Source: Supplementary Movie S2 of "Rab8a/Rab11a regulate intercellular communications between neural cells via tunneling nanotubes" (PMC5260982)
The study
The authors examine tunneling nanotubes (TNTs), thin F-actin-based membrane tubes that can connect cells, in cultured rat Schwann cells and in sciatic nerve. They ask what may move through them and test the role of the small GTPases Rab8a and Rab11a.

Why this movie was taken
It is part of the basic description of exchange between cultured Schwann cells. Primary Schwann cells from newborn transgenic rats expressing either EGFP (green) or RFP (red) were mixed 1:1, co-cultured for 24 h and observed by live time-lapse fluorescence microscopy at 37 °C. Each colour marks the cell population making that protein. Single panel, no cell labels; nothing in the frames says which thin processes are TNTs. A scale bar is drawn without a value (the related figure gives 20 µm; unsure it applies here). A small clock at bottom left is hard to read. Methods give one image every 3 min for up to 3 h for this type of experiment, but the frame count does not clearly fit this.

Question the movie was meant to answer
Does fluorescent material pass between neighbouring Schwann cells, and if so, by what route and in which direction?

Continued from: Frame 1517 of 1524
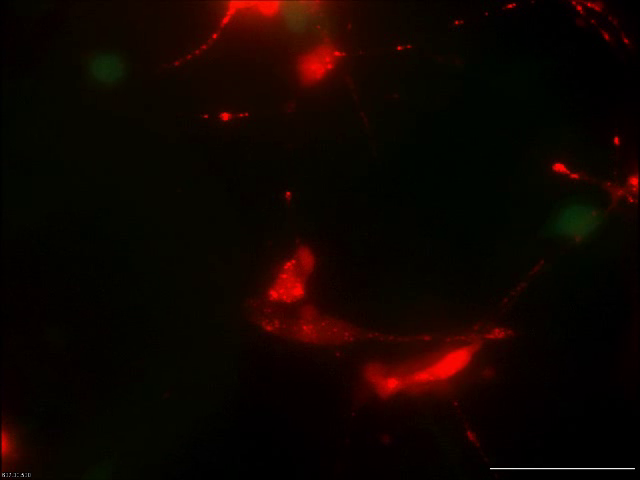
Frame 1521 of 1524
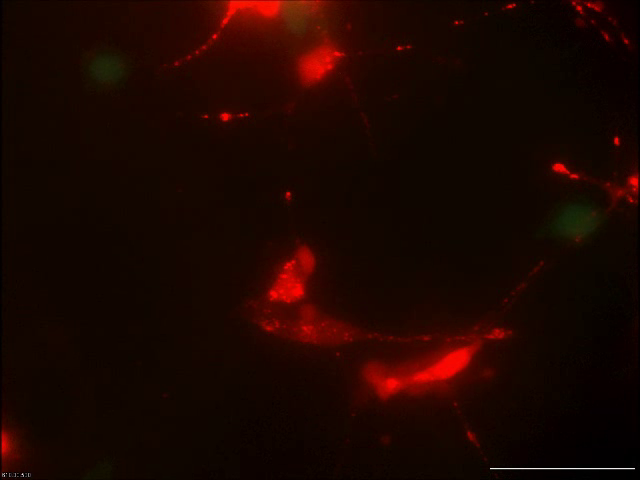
The Schwann cells do not visibly change over these few frames. The RFP cells keep their outlines, the former bridge cell keeps its smooth lobe, and the granules and beads hold their places. So short a pause proves little alone, but it continues the arrest that set in around frame 1400, about a hundred frames earlier. The same cells moved clearly over much shorter spans before that, so the stall is real; whether motors, actin or energy supply failed is not shown.

One possible route can still be examined. A row of RFP beads points from the tips of the RFP processes toward an EGFP cell whose lower edge carries an RFP spot, yet a dark gap remains and no bead advances. The alignment would suit cargo in a tube, but equally a fine RFP process running under that cell, so it does not show transfer. The faint overall shift in signal balance affects empty background too, so it reports imaging rather than protein exchange.

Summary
Cultured Schwann cells behave as motile spindles that explore with long processes, follow one another and continually remake contacts. The clock's unit is illegible, but it advances about 0.4 per frame to roughly 610; minutes, the likely unit, would make about 10 h.

At frame 1, one EGFP cell already holds RFP puncta, and an RFP cell has an EGFP speck at its edge. By frames 41–61, touching EGFP cells separate and draw out a thin strand, which is lost by 117. During 193–353, a rounded EGFP cell pours its body into its process and leaves the RFP mass carrying one RFP punctum. Its EGFP neighbour rounds and divides by 469, and the daughters re-spread by 605. From 605 to 921, beaded RFP branches repeatedly cross EGFP cells and withdraw, leaving many apparent gains behind as contact. One larger EGFP cell nevertheless brings in RFP puncta before a branch crosses it and keeps RFP in its processes from 605 to 1509. A migrating RFP cell trails a beaded strand that meets an EGFP process tip around 1009 and recoils after 1317. Movement stalls by about 1400 as EGFP, but hardly RFP, fades; smooth lobes follow.

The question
The movie answers this only partly. Some EGFP cells probably contain or firmly carry RFP material: puncta move with one cell in frames 1–61, one punctum moves with the spindle cell in about 268–976, and RFP stays with the larger cell in 605–1509. The spindle's often marginal punctum could be stuck to its surface, and fine underlying branches could explain part of the larger cell's signal. The reverse also has support: an EGFP speck moves continuously with an RFP cell from frame 1 to about 715, but it starts at the cell's edge and is not evident when the cell returns, so surface attachment is possible. Both directions are therefore plausible; RFP-to-EGFP has more examples. No entry was seen, so the route is unresolved. Strands at 61, 285–353 and 1009–1125 had TNT-like geometry, and the one at 1009 met a process of the other marker, but none was shown to be open or to deliver cargo. Prolonged contact in 669–921 produced no detectable transfer.

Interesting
First, Schwann cells seem to leave pieces behind. An EGFP fragment changes shape without a visible stalk (669), contracts to about half its area (1125) and fades before the cells do (by 1317), and an RFP branch separates by 1317. Such pieces could supply neighbours without TNTs. I am fairly sure of the fragments but not of uptake; membrane labelling, confocal tracking and phagocytosis inhibitors would test it.

Second, rounding has different outcomes. One EGFP cell rounds and divides (353–469), while another re-enters migration undivided (193–285). The latter could reflect adhesion loss or contraction. I am confident of the outcomes, less of the cause; a cell-cycle reporter with myosin or adhesion imaging would separate them. Division could also pass acquired cargo to daughters without new transfer.

Third, the late arrest and EGFP loss run together (about 1300–1509), while RFP stays bright and sharp, and smooth RFP lobes follow. Acidification with failing energy supply could link them, a moderate guess; separate EGFP bleaching is possible. A pH reporter, reduced illumination, actin imaging and a viability dye would test this.

